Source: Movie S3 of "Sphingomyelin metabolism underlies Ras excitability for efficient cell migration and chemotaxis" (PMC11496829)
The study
The authors use drugs that alter sphingomyelin metabolism in Dictyostelium discoideum and test what this does to Ras signalling at the cell membrane, cell migration and chemotaxis.

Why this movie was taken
Starved cells expressing RBDRaf1-GFP (green), which binds active Ras (Ras-GTP), had been cultivated with fendiline, an inhibitor of acid sphingomyelinase (SMase), the enzyme that degrades sphingomyelin. Four panels compare treatments begun about 30 min before imaging: A, fendiline kept, no SMase; B, fendiline kept, SMase added; C, fendiline washed out, no SMase; D, fendiline washed out, SMase added. For this type of confocal imaging the methods state that cells were in latrunculin A, which blocks actin polymerization, and 4 mM caffeine. The printed clock (min:sec) runs from 00:00 to 14:50, about 10 s per frame. Scale bar 10 µm.

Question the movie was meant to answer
Where is the active Ras reporter in the cells over time, and does this differ between the four treatments?

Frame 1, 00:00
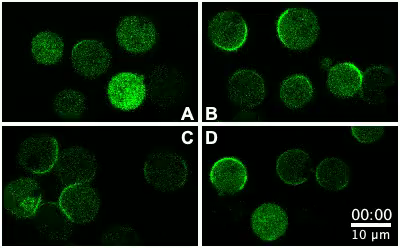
Each cell carries Ras anchored to the inner face of its plasma membrane, where exchange factors load it with GTP and GAPs switch it off. RBDRaf1-GFP drifts through the cytosol until it binds Ras-GTP, so a bright stretch of cell edge marks a domain of active Ras. In migrating Dictyostelium such domains set where the front forms. Latrunculin A has removed the actin output, which explains the round cells, while caffeine, known to dampen cAMP relay, favours self-organised Ras waves that need no external gradient. The experiment asks whether this patterning depends on sphingomyelin turnover: fendiline should let sphingomyelin build up, and added SMase or washout should relieve that.

At the start, Ras activity is already polarised in many cells outside the fendiline-only group. With SMase added (B), several cells hold a crescent along one side, facing different directions, as expected without a shared cue. After washout (C) two cells have clear crescents, and with both treatments (D) one has a strong, broad one. With fendiline alone (A) the reporter is mostly cytosolic, with only a faint rim on one cell. The brightest A cell probably just expresses more reporter. One time point could still catch cells between waves.

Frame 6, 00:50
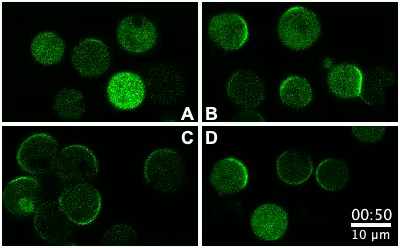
Ras activity is travelling around the membrane, most clearly after washout (C). In two cells of the cluster the Ras-GTP domain moves far round the edge in 50 s, clockwise in one, from its right side by way of its underside to its top, and counterclockwise in the other, about 140° at roughly 18 µm/min. The cells stay in place, so the signalling state itself moves: Ras probably self-amplifies at the leading edge of the domain while delayed inhibition, perhaps through GAPs, switches it off behind, with RBDRaf1-GFP unbinding and rebinding to follow. Opposite directions argue against a shared external cue. A silent neighbour lights up by 00:40, and another cell gains a new crescent, consistent with excitable onset, although a wave entering the focal plane would look similar.

In D, one strong crescent shifts sideways while another cell shows only a transient one. In B, crescents persist with smaller shifts. In A, the central cell's faint rim also travels, clockwise from its upper left across its top, but only about a sixth of the way round, and the other cells remain cytosolic. A chance gap between waves becomes somewhat less likely, though 50 s is still short.

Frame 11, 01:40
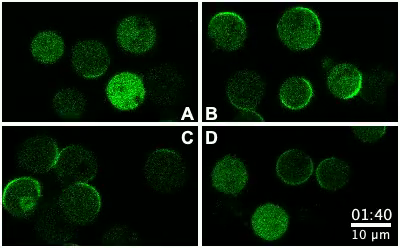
Ras activation is now completing cycles of travel, spread and shutdown, and one fendiline-only cell does this too. In A, the central cell's clockwise-moving rim fades over its upper side by about 01:10, then a clear Ras-GTP arc builds on its underside by 01:40. Fendiline therefore does not abolish repeated firing in every cell, though the other A cells remain cytosolic.

After washout (C), one domain sweeps clockwise to a cell-cell contact while the touching neighbour's domain clears its free side and runs counterclockwise toward the same contact. The contact brightens from 01:30, but the two membranes cannot be told apart there, so passage of activity between the cells is neither shown nor excluded. Another domain spreads both ways around its cell, as expected if self-amplification outruns inhibition. In B, one crescent travels counterclockwise about a quarter turn from its cell's right side to its top, another shifts clockwise from right to lower right, and a third cell's faint rim gives way to a stronger arc. In D, the strongest crescent collapses between 01:20 and 01:40, leaving RBDRaf1-GFP cytosolic. Local GAP activity probably dominated there, although the wave could have left the focal plane.

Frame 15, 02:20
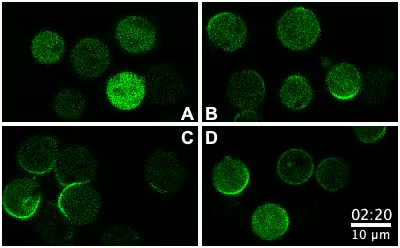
Ras activity keeps circulating after washout (C), and each wave is ending up on membrane that was inactive 40 s ago. Two cells carry Ras-GTP counterclockwise, one from the upper rim to the lower, while the upper-left cell carries its domain clockwise past the cell contact to its underside. The trailing membrane clears, fitting self-amplification followed by delayed inhibition. The touching neighbour's arc runs on counterclockwise, from the contact down its adjoining side, before weakening. Both waves were already travelling when they met and each kept its direction, so the contact did not stop them; whether it altered their timing cannot be told, because the two membranes are hard to separate there.

In D, a cell that was cytosolic at 01:40 starts a small patch by 02:00 that grows into a broad crescent by 02:20, so treated cells can still fire from a quiet state. In B, one crescent travels clockwise while several others weaken. In A, the single arc is lost by 02:00 and no clear domain replaces it, suggesting that waves under fendiline are rare, weak or short-lived, though this rests on few cells.

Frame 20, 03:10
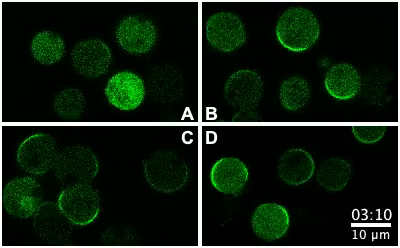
Ras waves keep circulating, and one now appears to be breaking into two. After washout (C), the upper-left cell carries its Ras-GTP domain clockwise about half a turn, from underside to top. In the lower cell of the cluster a new edge advances counterclockwise while part of the older domain lingers, leaving a dimmer stretch between them by 03:10. Inhibition probably caught the middle first. The lower-left cell's crescent holds until 02:50, then is lost within 20 s, so shutdown is faster than the active phase. The upper-right cell lights a weak arc on its free side, so onset there needs no contact.

In D, a previously cytosolic cell fires by 02:30 and keeps its domain, while a nearly uniform rim on another narrows to one side. In B, one cell's lower edge ignites at 02:50 and strengthens as two neighbours go nearly quiet, while the right-hand cell keeps its lower crescent and a dim cell an arc at its top. In A, only the central cell shows a faint, short arc from about 02:40, which moves from its top to its right side by 03:00. Waves under fendiline are therefore rare rather than absent, and this cell's low reporter level also makes them look faint.

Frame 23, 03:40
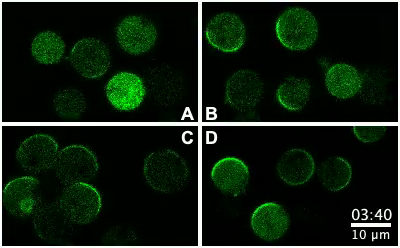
Ras waves outlive local shutdown in the treated and washed-out groups, and the apparent split after washout (C) has resolved into one surviving wave. In that lower cluster cell the left fragment is gone by 03:20, while the other Ras-GTP domain travels counterclockwise from underside to upper right, so the split did not yield two lasting waves. The lower-left cell, quiet at 03:10, relights along its top by 03:30. Inhibition there seems to have lifted within tens of seconds, unless a wave moved in from another plane.

In D, one domain runs clockwise from side to top while the cell below carries one counterclockwise, and a quiet third cell fires. In B, one crescent collapses within 10 s as two other cells build theirs, again out of step, as expected of cell-autonomous oscillators.

In A, the central cell relights faintly on its lower edge by 03:30 and at its upper left by 03:40, while its neighbours stay cytosolic. Its Ras circuit can still re-excite, and at separate sites. Because this cell carries little reporter, the faint arcs do not by themselves show that it activates little Ras.

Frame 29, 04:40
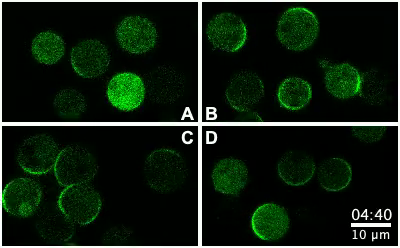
Ras waves are running along cell-cell contacts without being stopped by them. After washout (C), the upper-left cell carries Ras-GTP clockwise from its top while the touching neighbour carries its own counterclockwise. Both reach the shared contact around 04:00 and separate by 04:40, one onto the underside, the other down the adjoining side. Each wave was already running, so contact did not start them, although it could influence their timing. In the lower cluster cell the domain spreads both ways, then dims in the middle, leaving a strong left arc and a weaker lower-right one: another split, probably because inhibition follows the outgoing fronts.

In B, a quiet cell fires along its top by 04:10 and shifts activity to its right side by 04:20, while another's crescent widens to nearly its whole rim. In D, one crescent collapses within about 10 s of 04:00 and stays off, as the cell below carries its domain counterclockwise.

In A, only the central cell fires. Its arc strengthens at the upper left by 03:50–04:00 and then travels counterclockwise down its left side to the lower left by 04:40, nearly a quarter turn without a break. Fendiline therefore does not prevent a Ras domain from propagating once this cell has fired.

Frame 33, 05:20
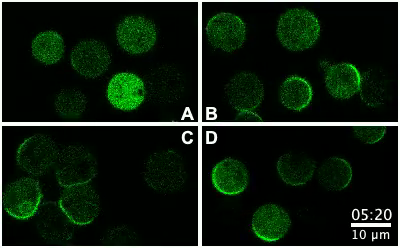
Two Ras-GTP fronts on the same cell can converge rather than stay split. After washout (C), the lower-left cell's domain reaches over its top to the right side by 04:50 while activity also descends the left. The arms meet underneath by 05:10, then the left clears, leaving one lower-right crescent. In the cluster's lower cell the two arcs join into a nearly complete rim at 04:50, but the right side shuts off by 05:00. Each cell thus returns to a single domain, probably because inhibition leaves only one stretch of membrane excitable. The upper-left cell continues clockwise and its neighbour counterclockwise.

In D, the left cell, silent since its collapse near 04:00, refires at 04:50, fitting a refractory period of under a minute. In B, the large upper cell's wave moves clockwise and dies as the small lower cell's rim narrows to one side.

In A, the central cell's arc slides counterclockwise along its underside and is gone from there by 05:20. This ends about 90 s of continuous activity that began at its upper left, so its Ras domain sustained itself well beyond a local flicker. No other A cell fires.

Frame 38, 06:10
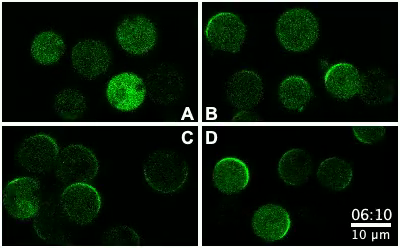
Ras waves keep turning in the washed-out and SMase-treated groups, and a cell's direction of travel is not fixed. After washout (C), the cluster's lower cell, whose wave ran counterclockwise before its domain split and rejoined, now carries Ras-GTP clockwise from left and underside to upper right in 50 s. The split and merger probably reset which flank remained excitable. The upper-left cell continues clockwise, while its neighbour goes quiet around 05:40 and relights on its free side by 06:10. The isolated right-hand cell gains a weak, broad rim, so firing needs no contact.

In D, the left cell's domain spreads over the top and around the underside, then clears behind, leaving Ras active on the opposite side. The cell below carries its wave counterclockwise. In B, one crescent travels counterclockwise from right to upper left as the small cell's fades.

In A, no cell sustains a domain, and even the central cell stays essentially cytosolic, which supports a weakened excitable circuit under fendiline.

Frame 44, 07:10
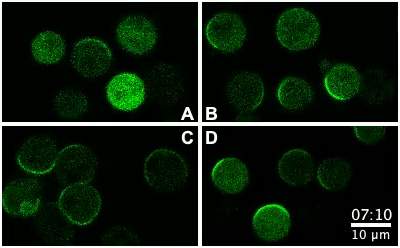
Ras activity can shut down completely and restart within seconds outside the fendiline-only group. In D, the left cell's Ras-GTP domain shrinks from its right flank toward the top, is gone by 06:50 as RBDRaf1-GFP evens out in the cytosol, and a new crescent ignites at upper left by 07:10. This gap of about 20 s suggests that recovery can be shorter than I estimated, at least where inhibition had probably decayed first. The cell below carries its wave counterclockwise to its top, where it lingers.

In B, the large upper cell fires on its left side by 06:30, then fades by 07:10, while the right-hand cell below it carries a crescent counterclockwise from upper left to underside and the small lower middle cell fires at its top. After washout (C), the upper-left cell's wave passes clockwise along the contact to its underside, while the cluster's lower cell spreads activity around nearly its whole rim.

In A, the central cell relights at upper right by 06:40 after over a minute without a clear domain, and its arc widens both ways across the top by 07:10. Its circuit remains excitable, but no other A cell fires.

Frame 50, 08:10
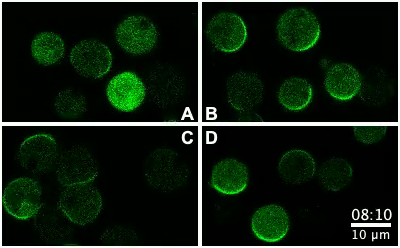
Ras waves are sustained for the whole minute in all four groups this time, including one fendiline-only cell. In A, the central cell's Ras-GTP arc, lit since about 06:40, first spreads across its top, then moves clockwise to its lower right by 08:10. It has lasted about 90 s, as long as this cell's earlier wave, and travels at roughly 10–15 µm/min, within the range of cells in the other groups. Fendiline therefore seems to lower the chance of firing more than the ability to propagate, although this rests on one cell; the other A cells stay cytosolic.

In D, the left cell and the cell below both carry strong domains counterclockwise, the latter about half a turn from top to underside. In B, the lower middle cell's wave makes well over a third of a turn counterclockwise, and the large upper cell refires by 07:50. After washout (C), the upper-left cell's domain continues clockwise to its top, its neighbour's runs counterclockwise to the lower contact, and the near-complete rim of the cluster's lower cell fades, probably because inhibition catches up everywhere.

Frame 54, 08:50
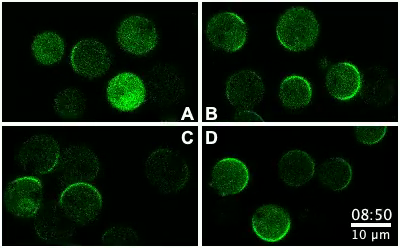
Under fendiline, the central A cell replaces one Ras domain with another rather than carrying one all the way round. Its Ras-GTP arc runs clockwise from the lower right to the underside by 08:20 and is nearly gone at 08:30, while a separate arc appears at the upper left by 08:20 and settles along the left side by 08:50. The membrane between them stays dark, so this looks like a fresh firing, unless the two join outside the focal plane. Both arcs stand two- to threefold above the cell's dim cytosol, as in SMase-treated cells (B), so their faintness partly reflects low reporter expression. The other A cells stay silent.

After washout (C), the cluster's lower cell, nearly quiet at 08:10, fires a strong arc along its top by 08:30 as the neighbour's arc at their contact fades. This makes contact coupling plausible, though a timing coincidence or ambiguity over which membrane is lit could explain it. The lower-left cell briefly carries two arms, then keeps only the top one.

In D, the left cell's domain travels counterclockwise from underside to top. In B, the large cell's wave runs clockwise and weakens while the lower middle cell's runs counterclockwise, and the upper-left cell's crescent thins in its middle, probably another inhibition-driven split.

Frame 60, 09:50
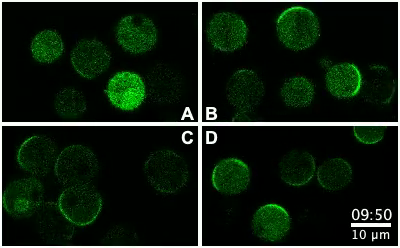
Ras waves are again shutting down and restarting on different schedules in neighbouring cells. In D, the left cell's Ras-GTP domain retreats to its top, is lost by 09:30, then relights there by 09:40 and spreads leftward by 09:50, so inhibition can lift quickly on membrane that was just active. The cell below carries its wave counterclockwise from underside to top, while the two dimmer cells carry theirs clockwise.

After washout (C), the upper-left cell's wave passes clockwise from the contact, through its underside, to its upper left. Its quiet neighbour fires across its top around 09:00–09:10, beginning largely away from the contact, which argues against simple transfer there, and that wave then runs counterclockwise.

In B, the lower middle cell's crescent collapses between 09:30 and 09:40 as the large upper cell ignites at its top. A dim far-right cell also fires, so low reporter expression need not hide waves.

In A, the central cell's left-hand arc moves only slightly, edging counterclockwise toward the lower left, and has nearly vanished by 09:50, about 90 s after it first appeared. It behaves more like a pinned domain than a wave; the cell's neighbours remain cytosolic.

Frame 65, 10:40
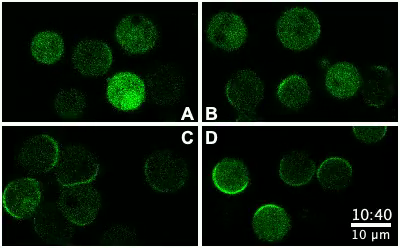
Ras excitability has returned quickly in the fendiline-only central cell. Its faint left-hand arc is gone by 10:00, then Ras-GTP builds on the opposite side from 10:10, peaks around 10:30 and is weakening by 10:40. The new site is membrane that had been quiet, where inhibition had probably decayed, so fendiline does not always impose a long silence between waves. The other A cells remain cytosolic.

In B, two strong crescents shut down by 10:20–10:30, one after moving clockwise. The lower middle cell fires at its top by 10:10, nearly loses the signal at 10:20, then holds an upper-left arc, as if a weak first attempt failed to sustain itself.

After washout (C), the upper-left cell carries its wave clockwise to the contact while its neighbour's runs counterclockwise along its underside, as the touching lower cell fades. The lower-left cell's two arms resolve mainly into the left one.

In D, the left cell's domain runs counterclockwise from top to underside; the two dimmer cells continue clockwise.

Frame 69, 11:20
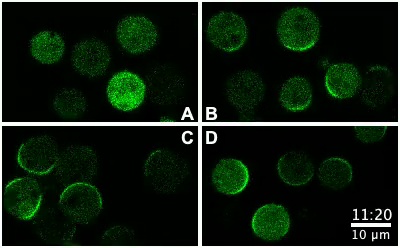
Quiet membrane is refiring in several treated or washed-out cells. In B, the large upper cell ignites at its lower right by 11:00 and the upper-left and right-hand cells by 11:10. They fire nearly together, unlike the staggered firing seen earlier, but at different sites and without touching, so chance is as plausible as a shared trigger. Two of these waves then run clockwise to the underside, while the lower middle cell's runs counterclockwise.

After washout (C), the cluster's lower cell fires across its top by 11:10, just after its neighbour's wave leaves their contact and moves counterclockwise toward extinction. This repeats the 08:30 sequence and modestly strengthens the case for contact coupling, though the new arc extends beyond the contact. The lower-left cell's domain clears in the middle, leaving two outward-moving arms.

In D, the left cell's wave continues counterclockwise as the cell below loses most of its own. In A, the central cell's brief arc is gone by 11:00, leaving RBDRaf1-GFP cytosolic in every cell.

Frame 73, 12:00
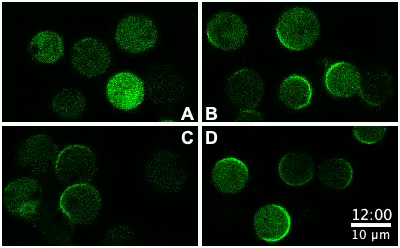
Ras domains here are being pruned by uneven shutdown as well as carried around the membrane. In B, the lower middle cell spreads Ras-GTP from its underside to nearly its whole rim by 11:40, then clears its left side and keeps a strong right-hand arc, probably because inhibition catches up first on one flank. The right-hand and large upper cells carry theirs clockwise, while the upper-left cell loses its lower arc and briefly lights its upper right, then its left.

After washout (C), the upper-left cell's wave runs clockwise to its top and fades until hardly any membrane signal remains by 12:00, through shutdown or by leaving the focal plane. Its quiet neighbour refires from about 11:40 along its top and upper left, mostly away from the active lower cell, which weakens the case for direct transfer across that contact. The lower-left cell loses both arms.

In D, the cell below refires at its lower right by 11:30 and spreads up that side, as the left cell's wave moves counterclockwise to its top. In A, no clear domain forms; the central cell shows at most a hint of rim along its top.

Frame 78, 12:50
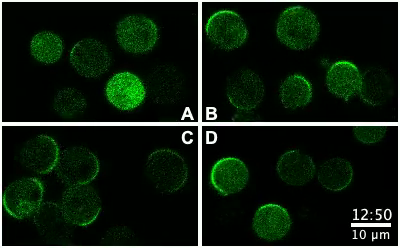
Ras activity is re-emerging across the washed-out group (C). The upper-left cell lights faintly at its top by 12:10 and carries Ras-GTP clockwise to its lower right. It resumes where its last wave faded and in the same direction, so that wave probably only weakened or left the focal plane. In the cluster's lower cell, one front descends the left side and another crosses the top to the right, and both end in a single lower-right arc. The neighbour's wave now runs clockwise, reversing its earlier direction. The lower-left cell refires as two arcs, and the isolated right-hand cell builds a broad rim.

In B, a dim cell fires on its right by 12:20 and carries its wave clockwise underneath, as the large upper cell's crescent dies. In D, the left cell and the cell below both carry strong domains counterclockwise.

In A, the central cell shows a faint upper-left arc by 12:50. The upper-right cell may also gain a slight rim; if it persists, that would be the first sign of Ras excitability in a second fendiline-only cell.

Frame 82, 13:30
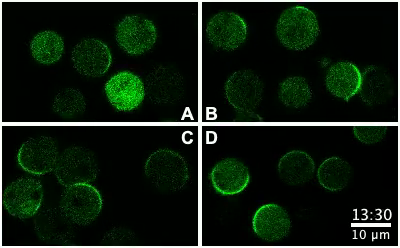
Ras excitability is now visible in a second fendiline-only cell. In A, the upper-right cell keeps a modest Ras-GTP arc along its right side until 13:20, and by 13:30 only a short upper-right remnant is left. The domain does not clearly travel, so this firing was probably weak and local. The central cell loses its left-hand arc and builds one on the opposite side from 13:10, which persists. Fendiline thus seems to lower the frequency of firing without abolishing it; the other A cells stay silent.

After washout (C), the upper-left cell carries its wave clockwise over a third of its edge in 40 s. The cluster's lower cell lights its top as its neighbour's wave reaches their contact and fades, again suggesting coupling, but its own domain was also spreading up its right side, which could suffice.

In B, the lower middle cell shuts down within 10 s and stays quiet, while the large upper cell refires at its top by 13:30. In D, the two brighter cells propagate counterclockwise and the two dimmer ones clockwise, each keeping its own direction.

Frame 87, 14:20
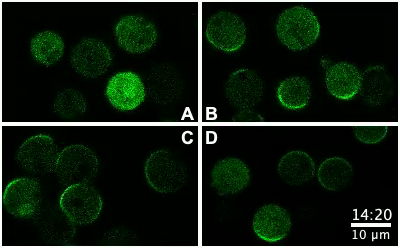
A third fendiline-only cell now fires. In A, the brightest cell, cytosolic until now, lights a broad arc along its upper left at 13:40 that shows for three frames and is gone by 14:10. The arc stands only slightly above the cytosol, because this cell holds so much unbound RBDRaf1-GFP, which could also have hidden weaker Ras domains earlier. The central cell's Ras-GTP arc holds on its right until 13:50 and dwindles to a trace by 14:20, when the upper-right cell may start a weak arc on its upper left.

In B, the lower middle cell refires on its left by 13:50 after about half a minute of quiet and spreads counterclockwise underneath, as three neighbours carry waves clockwise. In D, the left cell's domain moves counterclockwise from underside to upper right, then vanishes within 10 s, again showing abrupt shutdown.

After washout (C), the lower-left cell ignites at upper left as its right arc fades, probably where inhibition had decayed. The cluster's lower cell splits its domain into left and right arcs. Its neighbour stays dark while that domain lies at their contact, then lights mainly along its top and left, which weakens the coupling idea.

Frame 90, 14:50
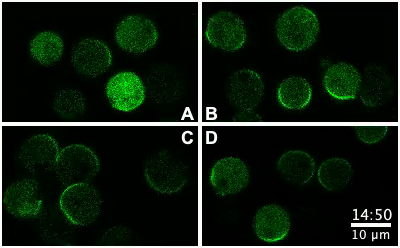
Ras excitability persists in all four groups at the end, still rarest under fendiline alone. In A, the central cell refires on its right side by 14:40, about where its last arc faded. The upper-right cell shows a brief upper-left arc, clearest at 14:30, so its circuit can fire again.

In D, the left cell relights on its left side by 14:30, about 10 s after collapsing. After washout (C), the lower cell's right arc shuts off by 14:40 while its left arc extends underneath, another split resolved to one domain. The lower-left cell swaps its upper-left arc for a short one at lower right. In B, the lower middle cell spreads Ras-GTP around its underside and up both sides.

Waves in B with fendiline still present suggest that sphingomyelin breakdown restores Ras firing. Ras anchoring is one probable link: in mammalian cells fendiline acts as a functional inhibitor of acid SMase and depletes plasma-membrane phosphatidylserine (PMC8244928), a lipid that anchors K-Ras. Changed membrane organisation or the ceramide produced could also act, and this movie reports none of these lipids. The few cells and lack of an untreated panel limit this conclusion.

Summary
Ras on the inner plasma membrane switches between GTP-bound and GDP-bound states, and RBDRaf1-GFP moves from cytosol to membrane wherever Ras-GTP accumulates. With actin blocked by latrunculin A, the round cells still generate Ras domains that start, travel around the edge, split, merge and collapse. Self-amplification with delayed inhibition probably explains this, as in earlier work on the same preparation (PMC6432713). At 00:00, crescents are clear in B, C and D but nearly absent in A. By 00:50, two washed-out cells carry domains in opposite directions, so no common external cue is needed. Waves recur out of step to 14:50, mostly at about 8–18 µm/min, so half the edge takes roughly one to two minutes. Some collapse within about 10 s and refire soon afterwards, as in D around 14:20–14:30. Under fendiline alone, the central cell fires repeatedly, with domains lasting up to about 90–100 s (03:40–05:10, 06:40–08:20, 08:20–09:50). The upper-right cell fires weakly near 13:00 and 14:30, and the brightest cell once, at 13:40–14:00. Otherwise these neighbours keep the reporter cytosolic.

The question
The movie answers this partly. The location is clear: in B, C and D the reporter repeatedly forms crescents or broader rims on the membrane, shifting over time, while in A it stays mainly cytosolic except in the central cell and, briefly, two others. Counting frames in which some 60° stretch of rim exceeds 1.6 times the cytosol, the B, C and D cells measured score about 77–100%; in A the central cell scores about 73% and three neighbours 0–3%. Two of those neighbours have cytosolic signal similar to strongly waving cells in B and D, so their silence is not explained by reporter level alone. Frames 00:00, 03:40 and 11:20 show the contrast; 08:10, 13:50 and 14:50 show that fendiline does not abolish activity. Crescents in B, with fendiline still present, suggest that added SMase counteracts the drug. B, C and D cannot be ranked, because cell contacts and panel scaling affect the measure. Few cells, variable expression, single focal planes and no untreated panel limit the comparison; the authors' companion movie of one untreated cell shows a strong travelling crescent like those in B–D.

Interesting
1. Fendiline-only cells differ: the central cell cycles while its neighbours are nearly silent. Its arcs reach two- to threefold above its dim cytosol, overlapping cells in B, and travel at similar speed (07:30–08:20). Fendiline may mainly lower the chance of firing. Confidence is moderate for the variation, low for the mechanism. Test: measure firing rate, speed and membrane-to-cytosol ratio in many cells, with a membrane sphingomyelin probe and matched reporter expression.

2. Waves reverse, split and rejoin, as in C's lower cluster cell (04:40–06:10). Lingering inhibition may decide which flank can fire. Confidence is high for the changes in this plane, moderate for the cause. Test: image whole cells in 3D with a PIP3 or PTEN reporter, and perturb RasGAPs.

3. That cell sometimes lights as its neighbour's wave reaches or leaves their contact (08:30, 11:10, 13:20), but other episodes do not fit. Contact might bias timing; confidence is low. Test: compare phases in touching and separated pairs, labelling each membrane differently.

